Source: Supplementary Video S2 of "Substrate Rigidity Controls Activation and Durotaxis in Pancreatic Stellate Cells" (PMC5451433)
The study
The authors culture human primary pancreatic stellate cells on fibronectin-coated polyacrylamide gels of soft (1 kPa) or stiff (25 kPa) rigidity, and test whether stiffness affects the cells' activation state and migration.

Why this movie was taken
It belongs to the tests of what cell machinery is involved in migration at a stiffness boundary. The cell followed was transfected with siRNA against focal adhesion kinase (FAK). It lies in the boundary region of a gel made of two adjoining parts: stiff on the left, soft on the right. Single panel, greyscale time-lapse phase contrast, 20x objective; no fluorescent marker is shown. The beads that mark the stiff gel are fluorescent and are not displayed, so the exact boundary is not marked. The movie covers 6 h in 35 frames, about 10 min apart if evenly spaced (the methods say every 15 min, so the interval is unsure). No clock or scale bar is printed in the frames shown.

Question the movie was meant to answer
How does a stellate cell with FAK targeted by siRNA move at a soft-stiff boundary, and does its movement have any direction relative to the stiffness difference?

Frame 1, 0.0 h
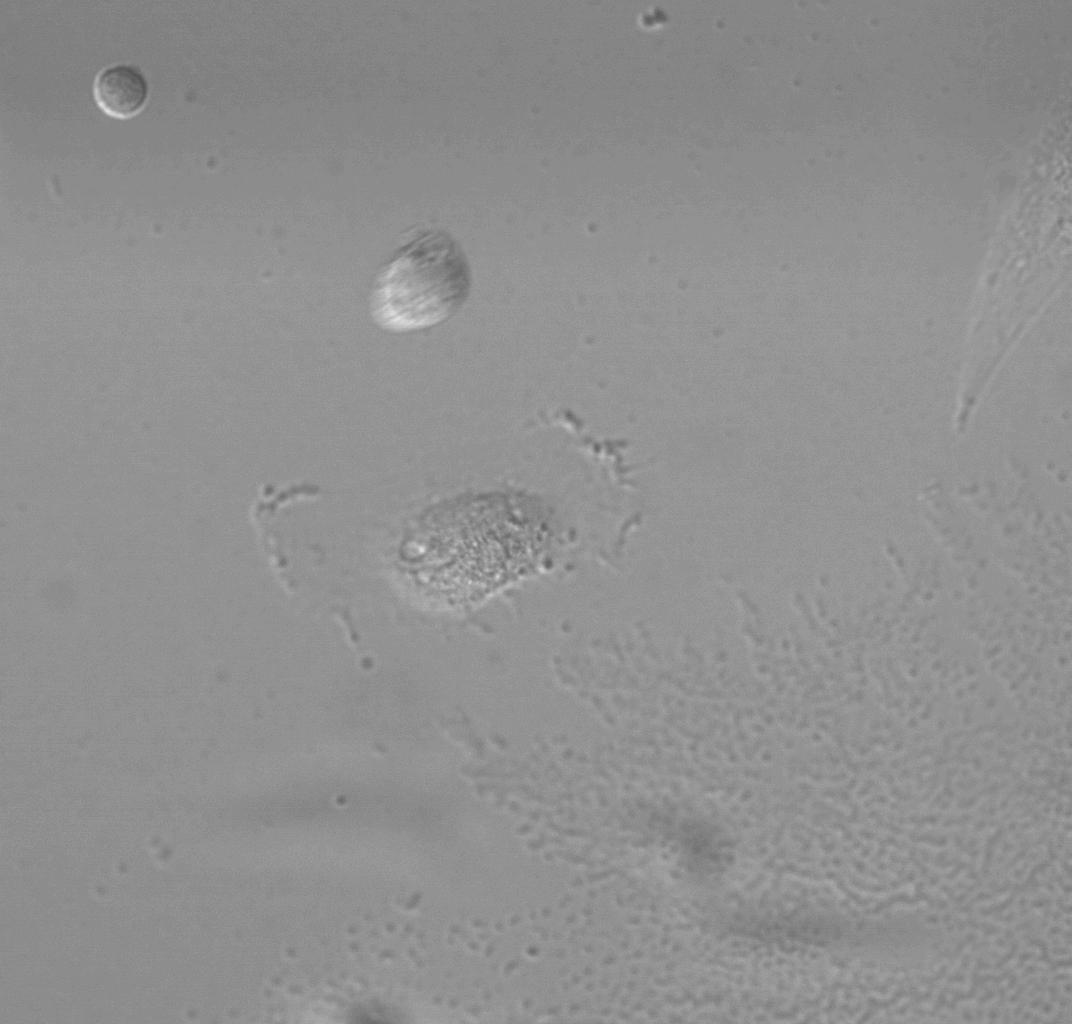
A pancreatic stellate cell grips fibronectin on the gel through integrins, pushes out a thin lamella by actin polymerisation and pulls on the gel with myosin. In other adherent cells, FAK works at these integrin sites, helping adhesions turn over and relaying how firmly the gel resists that pull; blocking its binding to paxillin impairs fibroblast durotaxis (PMC12431851). A cell straddling a stiffness step can therefore compare its two sides and often moves toward the stiffer one (durotaxis). Here siRNA targets FAK, so the test is whether the cell still moves, and whether it favours the stiff side on the left. The image cannot show how much FAK remains.

The central cell, probably the one followed, is attached and widely spread but has no single front. Its thick, granular body, packed with organelles and vesicles, sits inside a lamella so thin it is almost invisible. Short, dark ruffles mark the lamella's edge on both the stiff-facing and soft-facing sides, so protrusive activity is probably split between them. One frame cannot give a direction of travel. A compact, bright cell above it has no lamella and is streaked as if it moved during the exposure, so it is probably floating or barely held. A small round cell farther off is unspread, while a neighbour on the soft-side margin is drawn out into a tapered tail. The wrinkled texture below is probably the gel surface, and may not trace the boundary.

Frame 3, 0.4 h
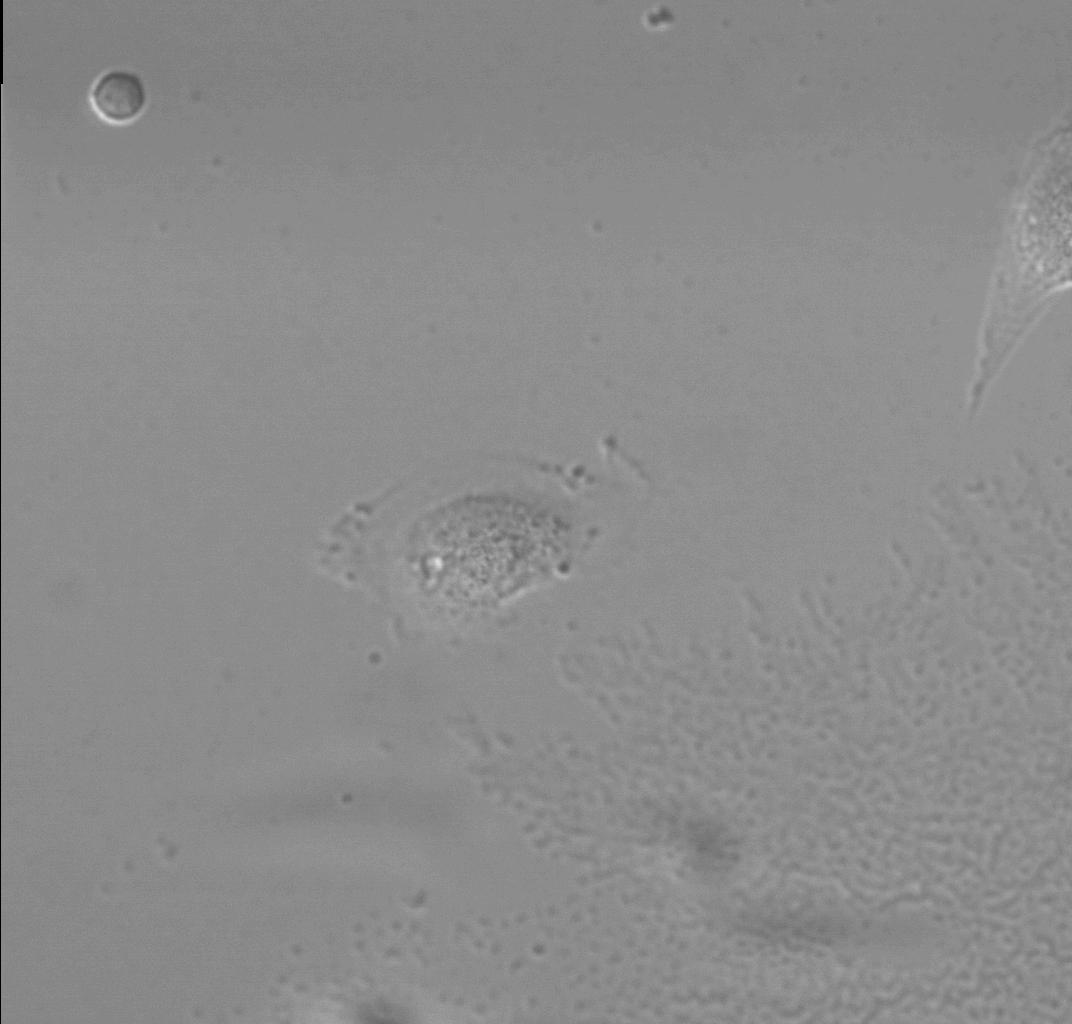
The stellate cell is drawing in its lamella on the stiff-facing side while its body stays almost where it was. The ruffled edge there has come about two-fifths of the way toward the granular body, at a steady pace since the start. The upper edge has also moved inward and now bows between the two ends. The soft-facing tip holds its reach, although most of the ruffles beside it have withdrawn, so the lamella is contracting broadly and not only on one side. Actomyosin pulling probably outweighs actin-driven protrusion where adhesions have weakened, and the bowed edge suggests tension between the sites still gripping. So the cell can retract after FAK siRNA, but losing ground on the stiff side for a few frames is not yet migration toward the soft side.

On the soft-side margin, the neighbour is contracting too: its flat body has thickened and rounded in place, and its tail has shortened slightly. The compact cell above vanished by 0.2 h without remnants, as expected of a cell that was floating or barely attached.

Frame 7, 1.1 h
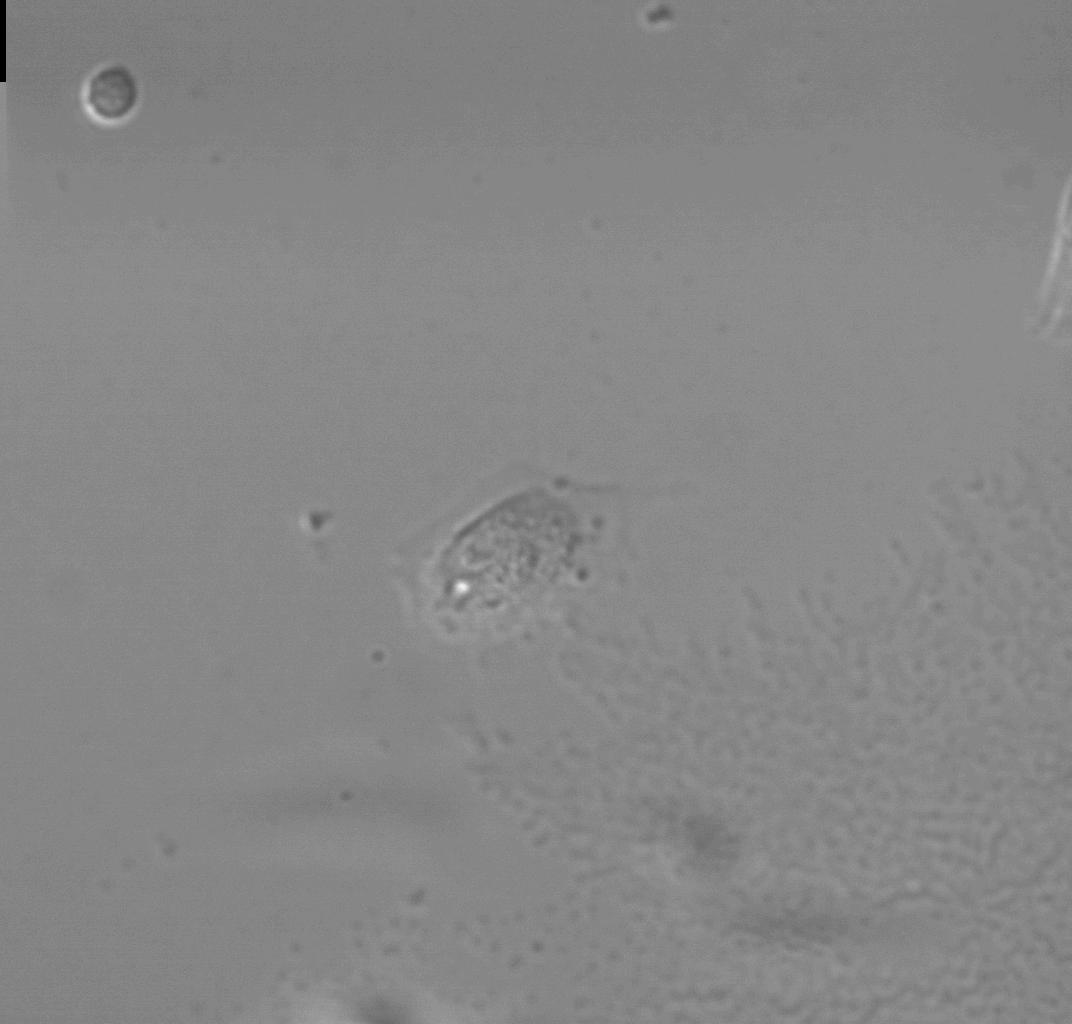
The stellate cell keeps giving up its stiff-facing lamella, and its body has now begun to follow, shifting toward the soft side by about an eighth of its length. The stiff-facing edge drew in steadily and lost its ruffles. The body narrowed and tilted, its stiff-facing end moving more than its soft-facing end, so part of this is contraction rather than travel. Myosin probably pulls the cell inward as adhesions on that side release.

The soft-facing ruffle also withdrew, but from 0.9 h a thin process reaches beyond its former position. This may be a new actin-based extension; a retraction fibre left by a nearly invisible lamella could look similar. Either way, the cell has no broad leading lamella yet, and so small a shift does not establish a direction.

The neighbour's tail shortened sharply by 0.5 h and was gone by 0.7 h. Its rounded body then withdrew farther onto the soft side, leaving only an edge in view by 1.1 h. That order fits the release of a trailing tail followed by recoil of the body.

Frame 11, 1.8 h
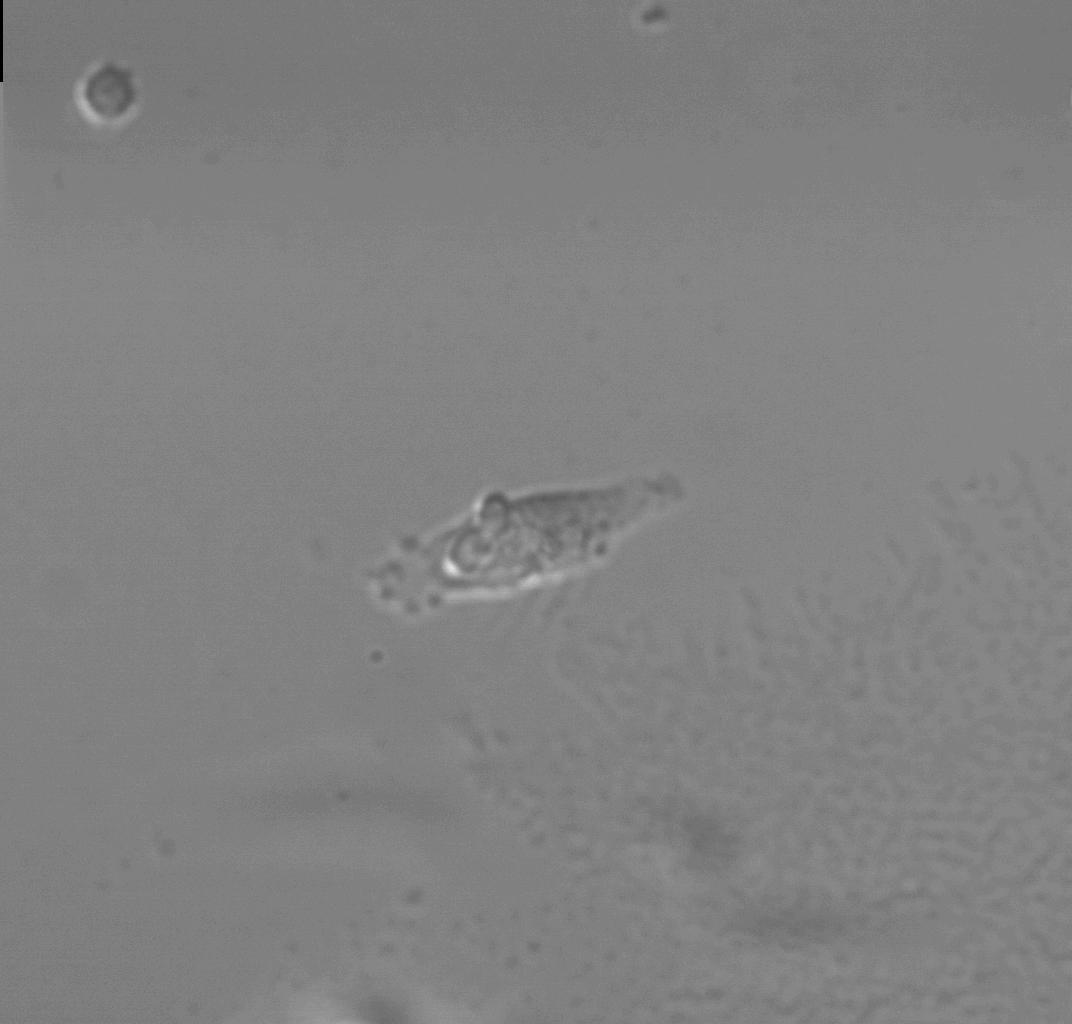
The stellate cell has stopped simply withdrawing and become bipolar, pushing out toward both the stiff and soft sides. It was still compact at 1.2 h. By 1.4 h small ruffling tips had appeared on opposite sides, and by 1.6 h they had broadened and the body had stretched into a spindle. Actin polymerisation has therefore restarted at two ends, while myosin tension between their adhesions probably draws in the flanks. Fine lines radiating from the lower flank could be retraction fibres or wrinkles in the pulled gel. In other fibroblasts, FAK depletion leaves cells elongated, with two protruding ends and no stable rear (PMC7463699), so this shape is one that FAK loss could favour, though one cell cannot show that it did.

The stiff-facing end has regained about a third of the ground lost earlier, so the early retreat was not the start of steady travel toward the soft side. The soft-facing end widened where the thin process had reached, supporting a live extension, perhaps along an old fibre, but by 1.8 h it had tapered. The body's centre has barely moved, so two opposed fronts give no net direction yet.

The round knob new on the upper edge is probably a bleb or folded ruffle.

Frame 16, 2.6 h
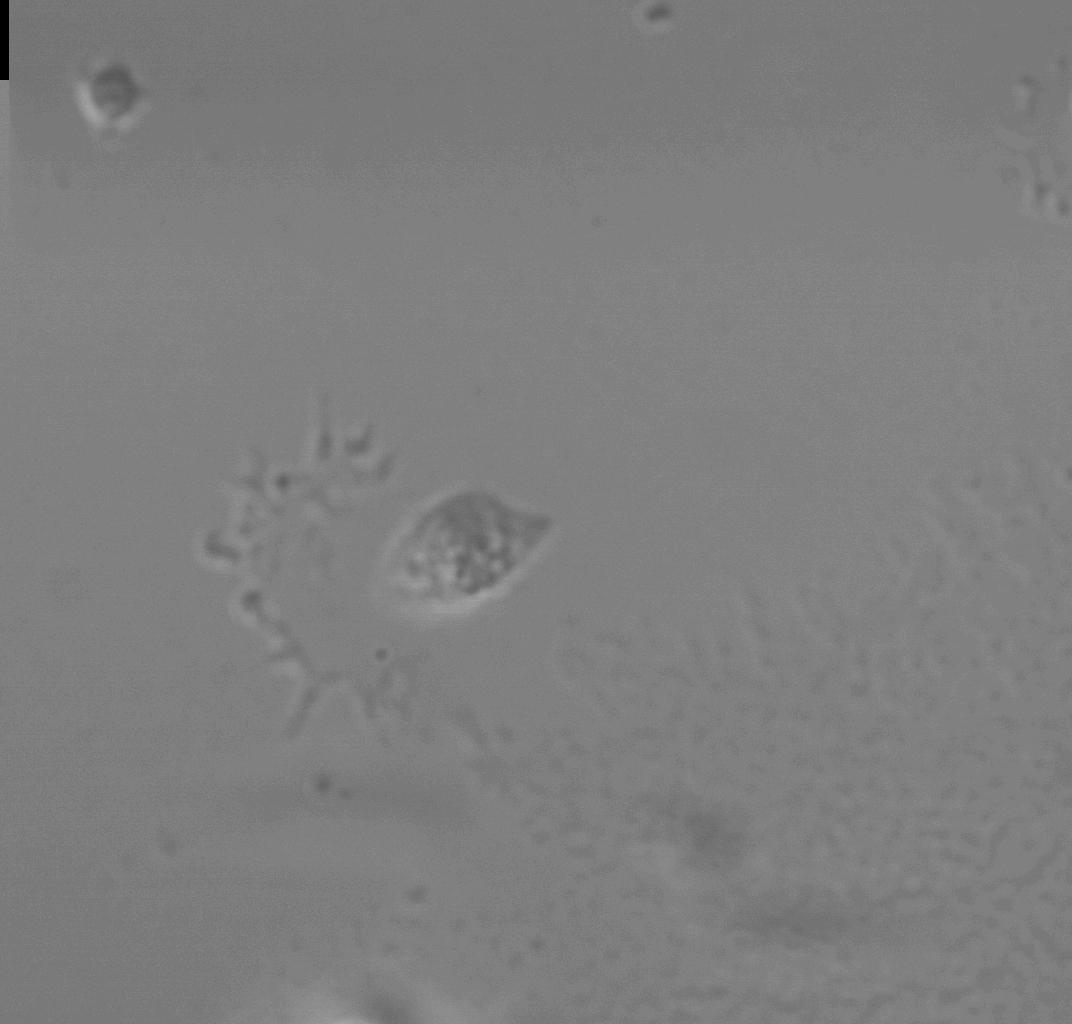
The stellate cell has broken its two-ended stalemate, building one broad front toward the stiff side and then releasing its soft-facing tail. A ruffled lamella fanned out from the stiff-facing end from 1.9 h and reached its farthest by 2.5 h, now edged with spikes that are probably actin bundles or folded ruffles. The soft-facing tip meanwhile stayed stretched, sending out a brief thin process at 2.3 h. The body moved little until after 2.5 h, when the tail recoiled and the cell rounded into a teardrop displaced toward the stiff side. This order suggests that tension built against the tail's adhesions until they gave way.

After FAK siRNA, then, this cell can still polarise, release a rear and step. That is its first clear displacement and it points toward stiffness, but one step after an opposite retreat does not establish durotaxis.

The upper-edge knob had gone by 1.9 h, fitting a transient bleb or ruffle. Another cell's ruffled edge has appeared at the soft-side margin.

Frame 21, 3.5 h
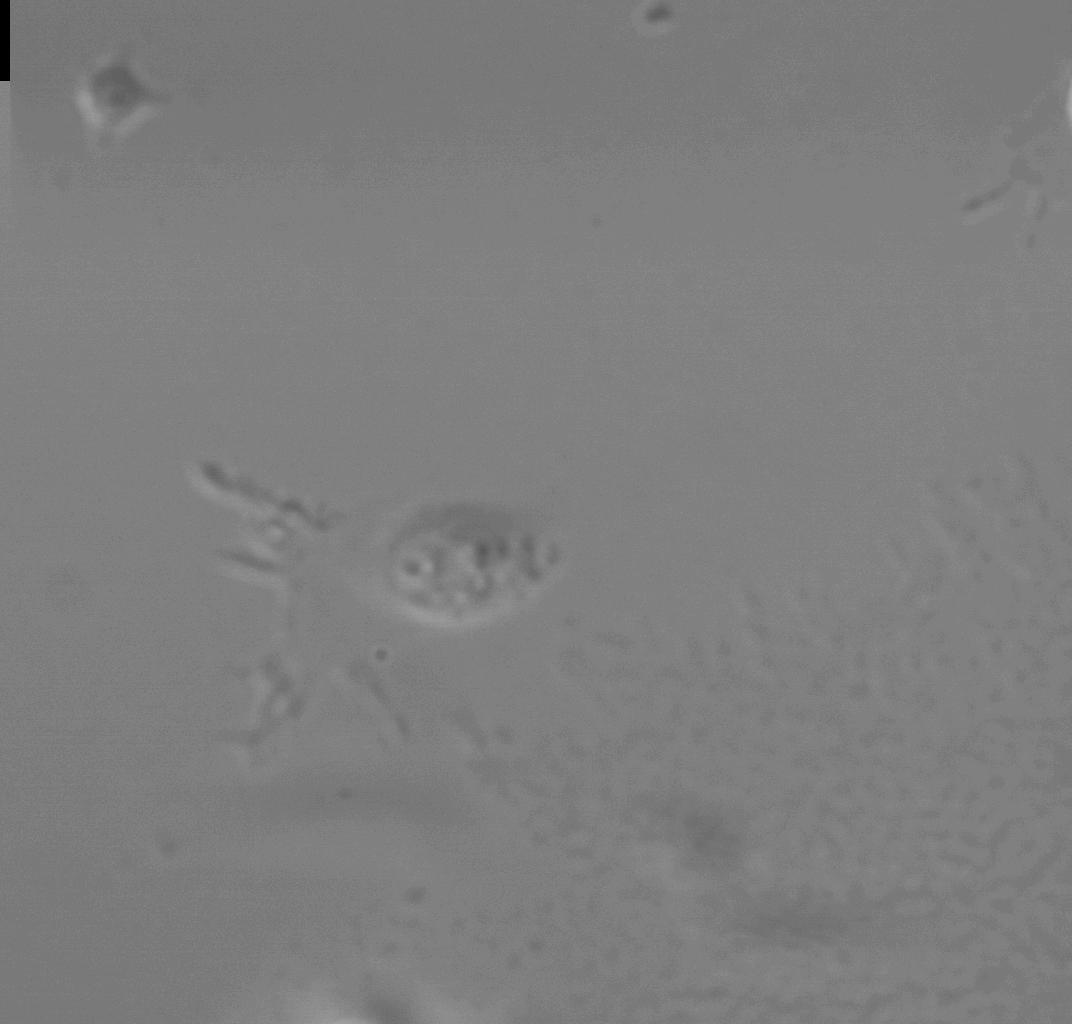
The stellate cell completes its rear release, then stalls: its front stays on the stiff side, but the body does not follow. By 2.8 h the soft-facing tail had been absorbed and the body was compact, slightly closer to the stiff side. From 3.0 h the body flattened into an oval, its halo fading and its granules resolving separately, and it widened back toward the soft side. By 3.5 h it lay about where it was at 2.6 h. Released tension probably let it recoil, then relax and respread.

Meanwhile the continuous lamella split into two lobes with an inward-bowed edge between them. Their spikes lengthened into straight processes, most clearly the upper one by 3.5 h. Protrusion probably persists where adhesions hold while myosin draws in the stretch between, though some spikes could be retraction fibres or folded ruffles. Polarity toward stiffness thus outlasts the step without yielding more travel.

The small round cell on the stiff side has turned angular with short points, probably beginning to spread. The soft-margin neighbour now extends thin processes.

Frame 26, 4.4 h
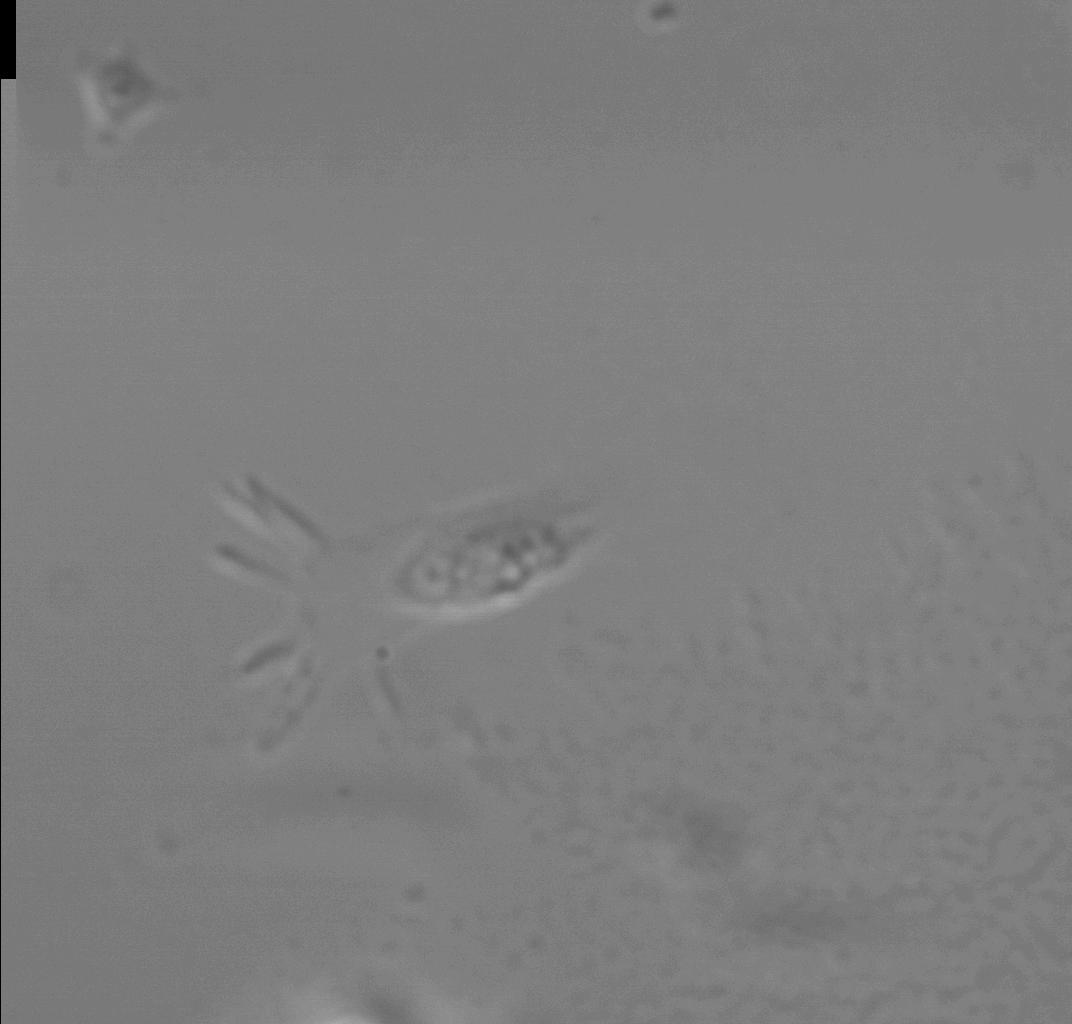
The stellate cell is now under tension along its length. Its stiff-facing front gives ground while its body stretches back toward the soft side. The edge between the two front lobes bowed farther inward, yet the outer processes kept nearly the same reach as they straightened into separate spikes converging on the cell. Myosin is probably drawing in membrane between sites that still grip. This makes retraction fibres or tensed, folded edges likelier than the active protrusion I favoured at 3.5 h, although the lower spikes changed shape and some may still be growing.

The body narrowed and tilted gradually, then, mainly after 4.2 h, lengthened into a spindle with a tapered soft-facing end. That end probably renewed its protrusion or adhesion there, restoring the earlier tug between two ends. The stiff-facing end of the body hardly moved, so this is mostly elongation, with no net step toward either side.

The soft-margin neighbour's processes had left view by 3.9 h. The small stiff-side cell stays angular and in place.

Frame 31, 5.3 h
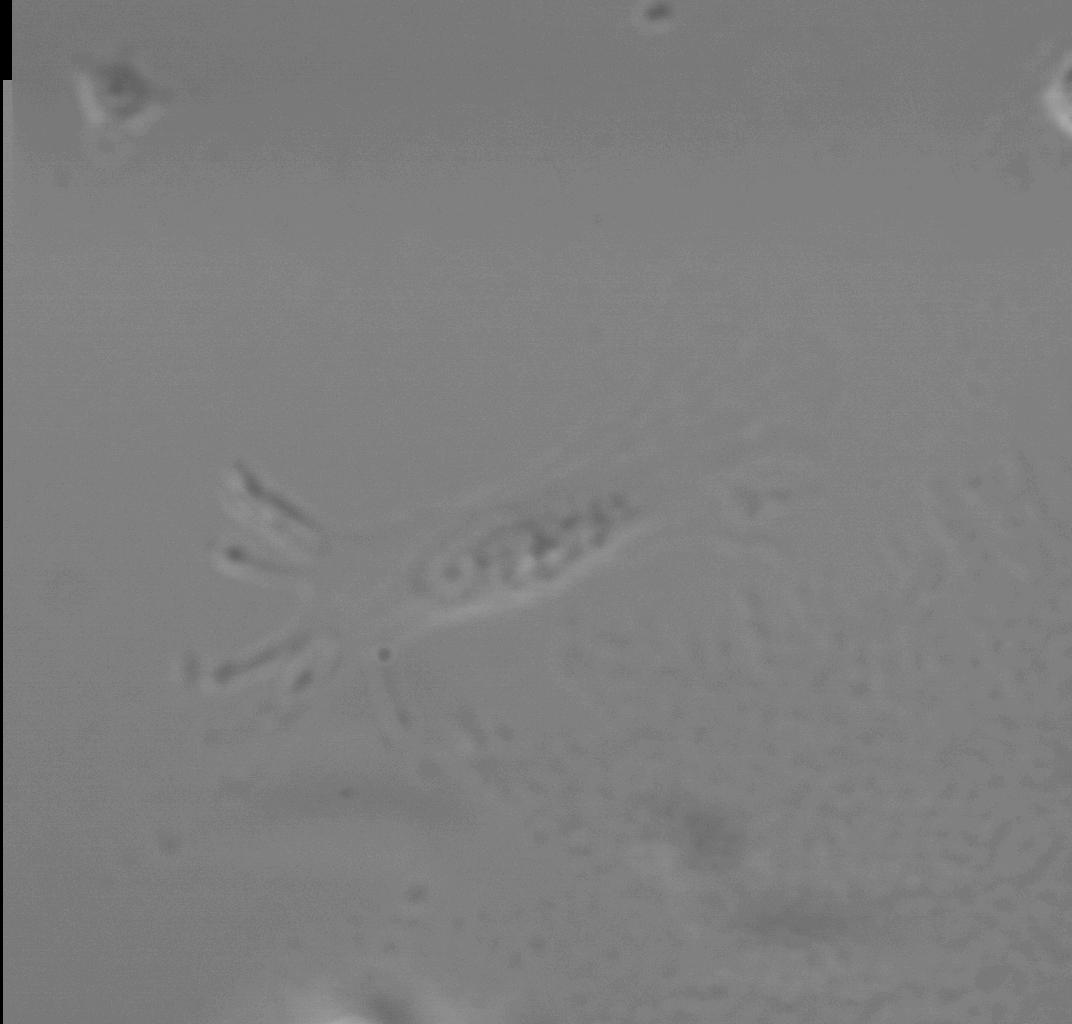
The stellate cell is now extending strongly toward the soft side while its stiff-side processes hold on, so tension along its axis has stretched it further rather than moved it as a whole. From about 4.8 h a very thin extension reached well beyond the tapered soft-facing end, and by 5.1 h fine folds lay along it. Some are probably ruffles of a new lamella, though wrinkles in the soft gel could look similar. The body lengthened and flattened, losing much of its halo, and its probable nucleus shifted slightly toward the soft side, so a little of this is translocation.

On the stiff side, the upper spikes kept about the same reach, as anchored fibres would. A lower one lengthened outward, mainly between 4.8 and 5.1 h, while its neighbour shortened. That supports active growth in at least some spikes, so both ends are protruding again and the cell's one clear step toward stiffness has not been followed up.

A rounded cell has entered at the upper soft-side margin.

